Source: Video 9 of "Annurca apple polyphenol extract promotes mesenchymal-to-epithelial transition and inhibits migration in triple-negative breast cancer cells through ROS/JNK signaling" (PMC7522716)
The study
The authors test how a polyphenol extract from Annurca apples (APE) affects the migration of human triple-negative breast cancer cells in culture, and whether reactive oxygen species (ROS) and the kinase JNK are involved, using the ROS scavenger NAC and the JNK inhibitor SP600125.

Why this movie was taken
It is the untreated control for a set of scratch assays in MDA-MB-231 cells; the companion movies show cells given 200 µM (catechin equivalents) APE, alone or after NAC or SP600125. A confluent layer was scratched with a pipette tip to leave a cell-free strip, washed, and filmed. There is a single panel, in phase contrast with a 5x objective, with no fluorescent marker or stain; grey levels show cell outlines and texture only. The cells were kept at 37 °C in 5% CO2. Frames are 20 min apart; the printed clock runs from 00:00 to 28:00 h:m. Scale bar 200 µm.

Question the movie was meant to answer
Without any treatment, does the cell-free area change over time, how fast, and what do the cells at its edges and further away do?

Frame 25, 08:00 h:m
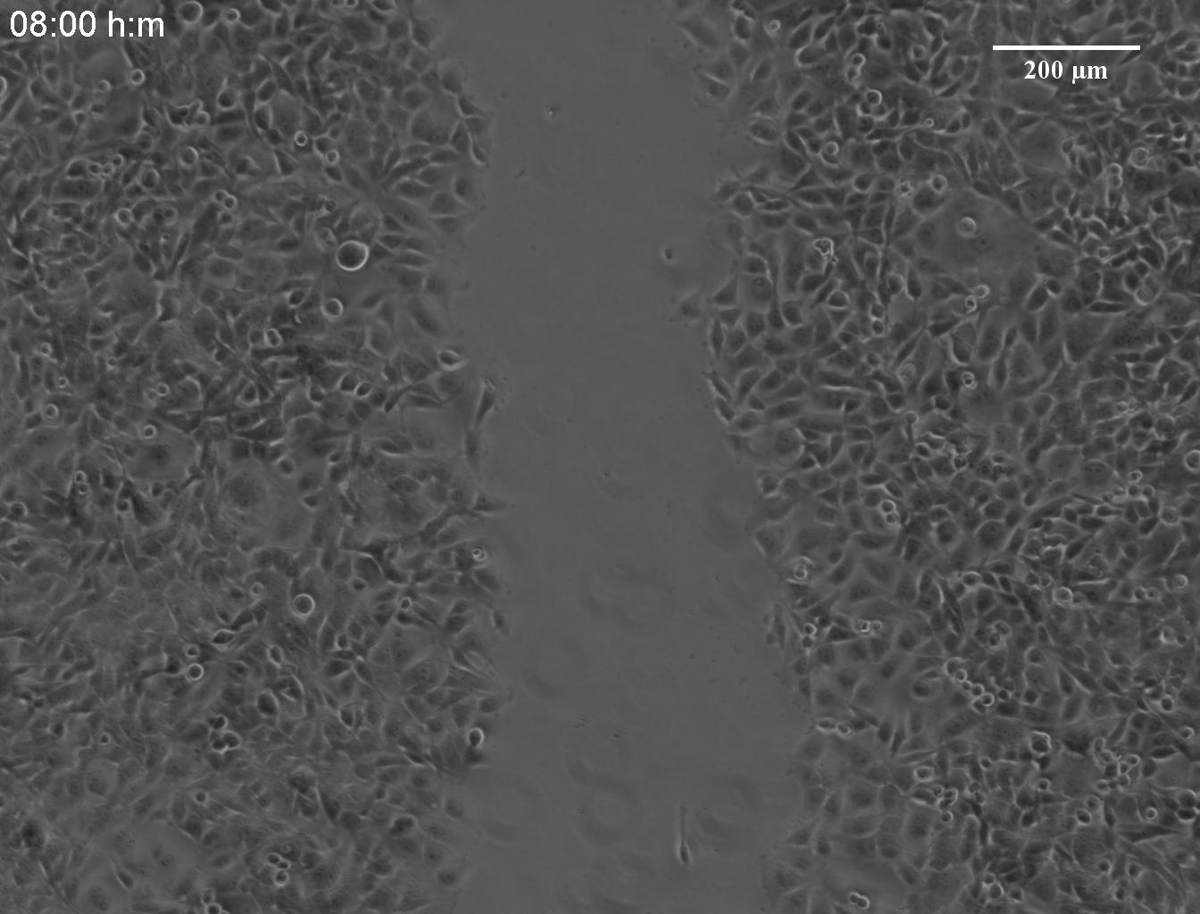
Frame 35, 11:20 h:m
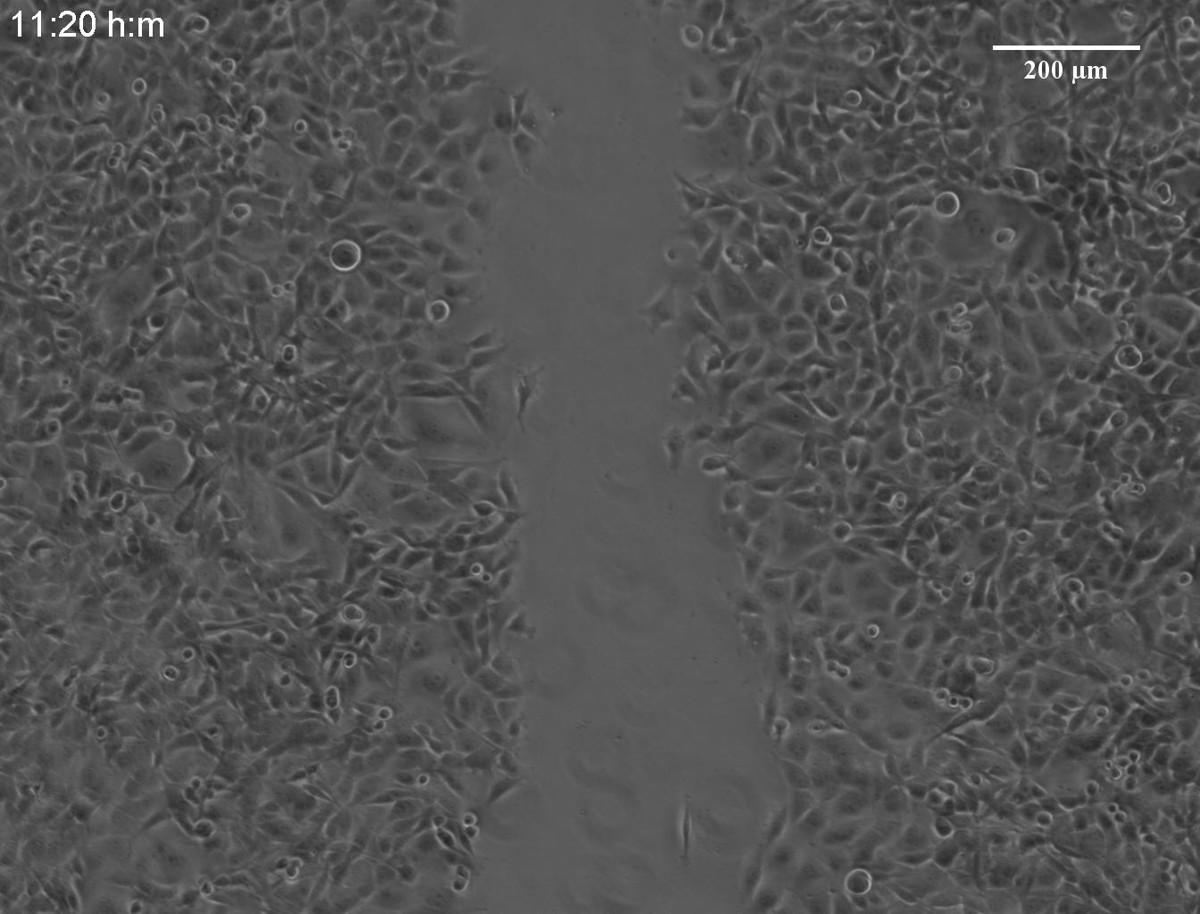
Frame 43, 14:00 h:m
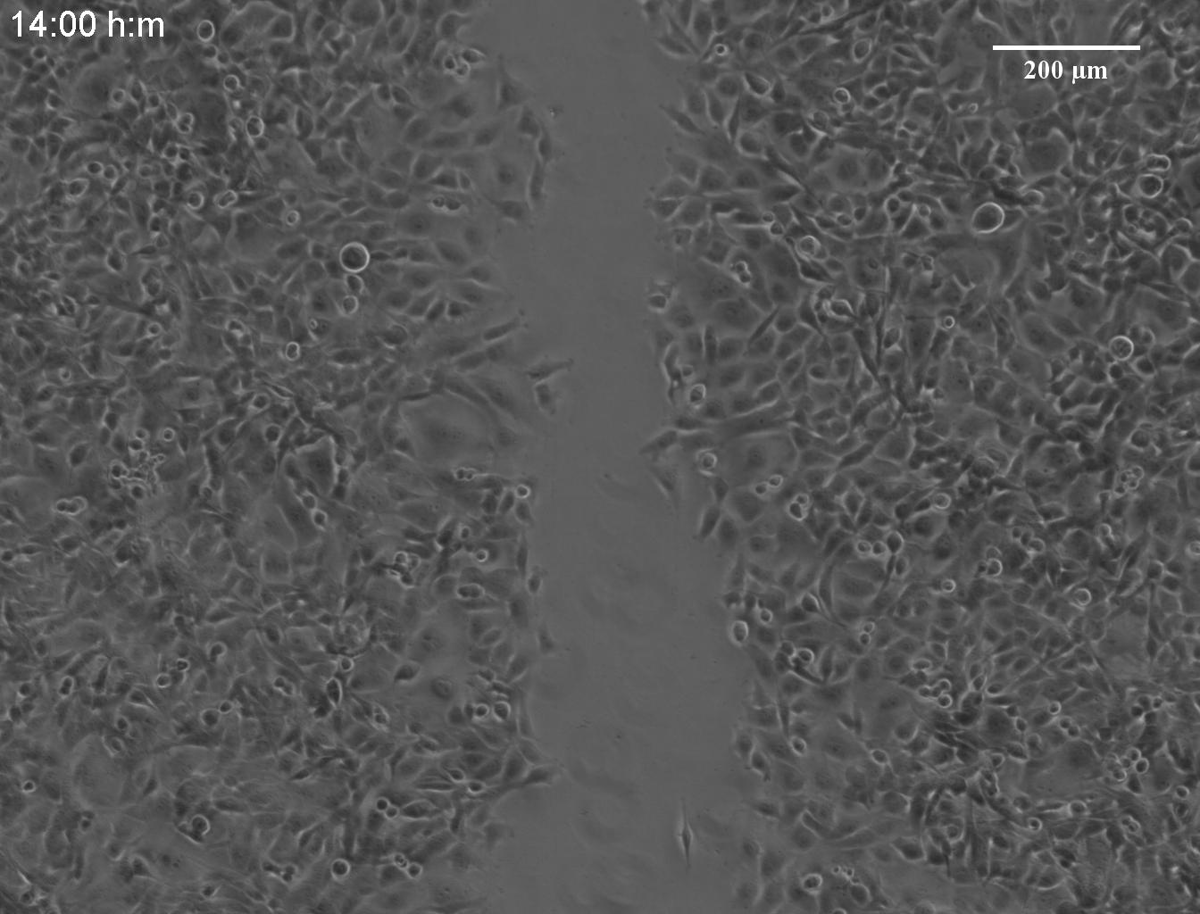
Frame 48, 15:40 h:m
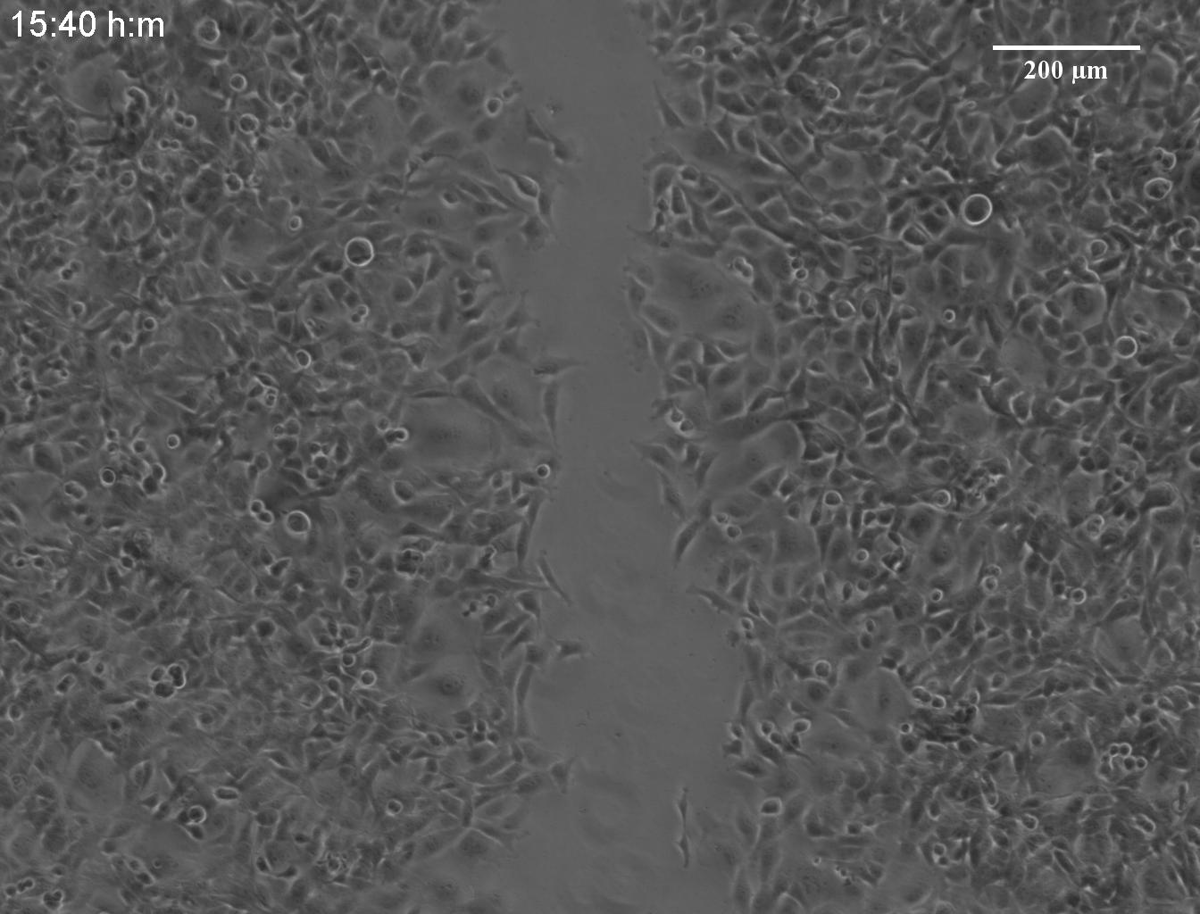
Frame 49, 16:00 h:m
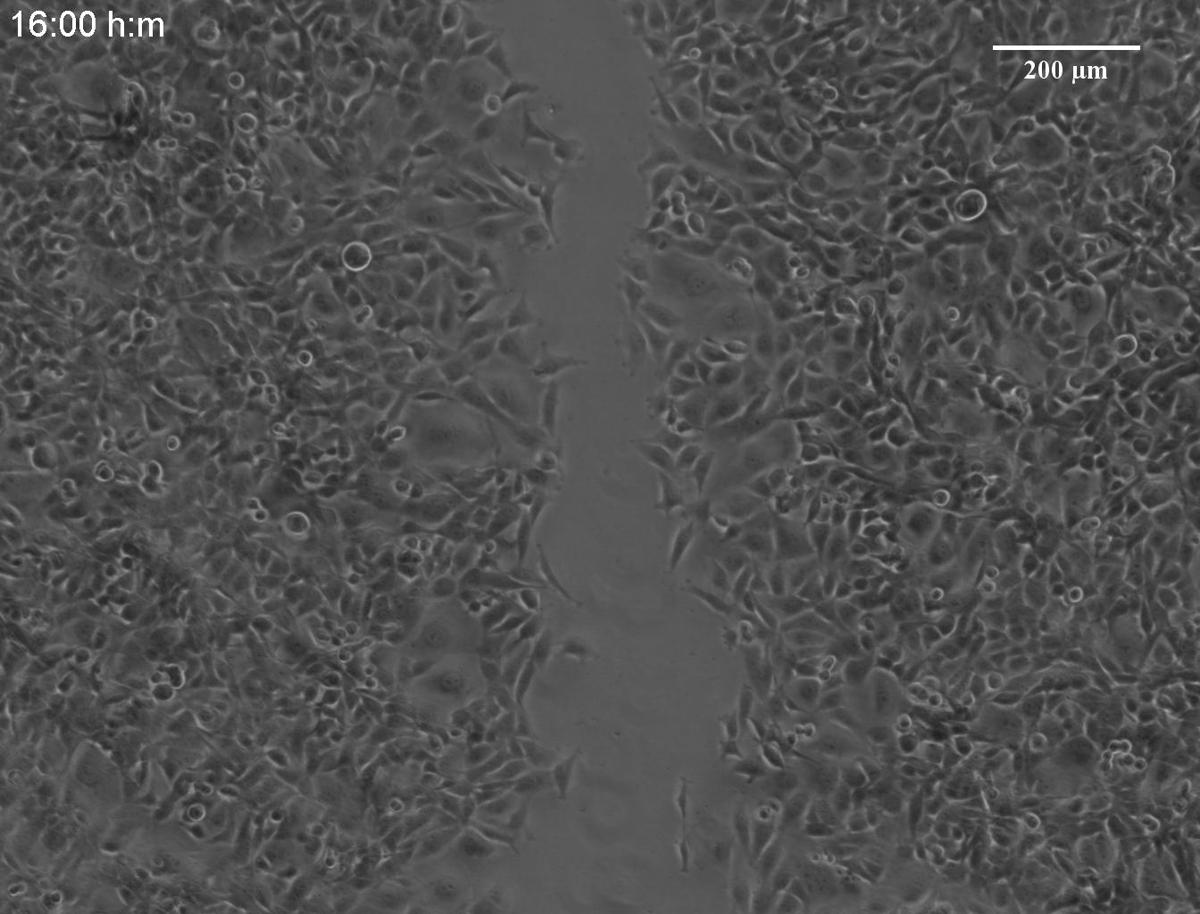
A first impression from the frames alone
Giant rounded cells stay spherical and uncleaved for about 10 to 20 h without visibly bursting. Seen: spheres appear at about 07:20, 11:00, 14:00 and 17:40 and are all still there at 28:00. At least three follow sudden contraction of a flat cell. The largest is roughly 40 µm across, about twice the width of ordinary rounded cells. Most rounded cells that could be followed at the fronts became pairs within about 1 to 2 h. Established: polyploid cancer cells with extra centrosomes can arrest long in mitosis, and they can slip or die. Inference: this untreated culture contains a polyploid subpopulation that rounds but cannot complete division. A stably swollen dead cell stuck to the layer is the main alternative. Such cells would matter for a ROS/JNK study because they could respond to stress differently.

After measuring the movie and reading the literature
Giant flat cancer cells ball up, stay round
In one film of untreated breast cancer cells, four rounded cells, three of them seen to form when a flat cell suddenly pulled in, stayed whole, round and undivided for the remaining 10 to 20 hours, but the film cannot tell stalled division from cells that had let go or were dying.

The tests that would name these cells, DNA content, a mitotic marker and a viability dye, cannot be run on a phase-contrast film. What follows is a description, with a weakly preferred cause.

In this single untreated MDA-MB-231 field, four rounded cells stayed spherical and uncleaved to the end of filming. In three of the four a flat cell was seen to pull in first. Sphere 1 formed at frames 22-24 and lasted about 20 h. Sphere 2 came from the giant flat cell in the right layer, which retracted at frames 40-41 and was round by 43-44. Sphere 4 formed at frames 53-55. Sphere 3 appeared at frame 34 without a traceable parent and, at 26-31 µm, is not clearly giant. The first reader's 11:00 onset for sphere 2 belongs to another cell, which broke up or divided by frame 37.

Such persistence is rare: 6 of 612 ring tracks lasted 8 h or more, and 3 of 11 segments about 30 µm or wider, all spheres 1 and 2. It is not exclusive to giants, since one ordinary-sized round cell lasted 9.3 h. Nor is it the usual fate of giants: at least two near sphere 3 stayed flat for most of the film.

Repetition is weak. Video S1 is the same film, so there is no second untreated field. One of three independent movies, S10, has a similar sphere (12.7 h), but its contraction from a flat cell was not seen. No treatment effect can be claimed.

Mitotic arrest of polyploid cells remains possible because rounding is fast and the rims stay smooth. Against it, nucleolus-like spots were visible during or just before contraction in both parents legible enough to judge, and no sphere tried to cleave or respread. Against my preferred reading, loss of adhesion by interphase cells, nucleoli can survive into early mitotic rounding, chromosomes are unresolvable at 5x, and no sphere floated away. Early death is a third option. Slight shrinkage is measurable in only two of four.

The paper's Figs 1 and 3 and supplement use these movies for wound closure only and do not mention the spheres. Its mitosis counts could include such cells, but four would matter little. The nearest paper opened, PMC9960874, describes giant MDA-MB-231 cells and slippage after doxorubicin. What is left is a small undrugged case of a known kind of cell, with its cause open.

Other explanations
(1) Prolonged mitotic arrest of polyploid cells, about 25%. For: rapid near-perfect rounding, smooth rim, no collapse. Against: nucleoli during or just before contraction in 2 of 2 legible parents; 0 of 4 attempt cleavage or respread in 10-20 h; ploidy never measured. (2) Death early, with a swollen or fixed body stuck to the layer, about 15%. For: inert for hours; an inner ring in sphere 1 late (f80-85), which could also be focus or overlap. Against: intact rim; core grey level does not drift to background in sphere 2 (71 at f45 and f85); no swelling or burst. (3) Cell-in-cell structure or other, about 9%. For: internal lobes in sphere 2 at f49-53 and a neighbour merging visually with sphere 4 at f80-84. Against: sphere 4 is alone again at f85; overlap would do the same. (4) Drift, splice or tracking artefact, about 1%: frame-by-frame crops and shift checks speak against it.

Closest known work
Nearest opened: PMC9960874 (passages): MDA-MB-231 after doxorubicin undergo mitotic slippage and form persisting polyploid giant cells. Same line and giant cells; differs in being drug-induced, over days to weeks, and in showing slippage rather than lasting spheres. PMC6721694 (passages): live imaging of slippage, cytokinesis failure and fusion in heat-shocked MGC-803 and MCF-7; other lines and trigger. PMC4690326 (passages): CoCl2-induced giant MDA-MB-231 cells with scratch assays; no rounding fate in the passages read. Abstract openings only: PMC5431940 (drug-detached MDA-MB-231, about 95% viable) and PMC5650293 (Wee1-inhibitor mitotic arrest). Left as new: only the descriptive case of 3 flat cells in one undrugged field that round and stay round for 10-20 h. Absence in print rests on six searches and partial reading.

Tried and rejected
S1 as an independent control: rejected, identical to S9 in 13 of 13 frames compared. The first ring tracker lost sphere 1 after f49; whole-frame detection and linking replaced it. Sphere 1's crops after f51 in a check show another object and were not used. A 6 h track at (260,706), 28-30 µm, was not a clean sphere by eye. Comparing frequency between treatments was rejected: one field each, with different contrast and crowding. The f34 sphere beside the giant flat cell is not sphere 2. Earlier wording that spheres are carried passively and sit in a multilayer was dropped as unmeasured. The number of giant flat cells that stayed flat was not counted; at least two near sphere 3 stay flat for most of the film, so rounding is not the general fate of giant cells.

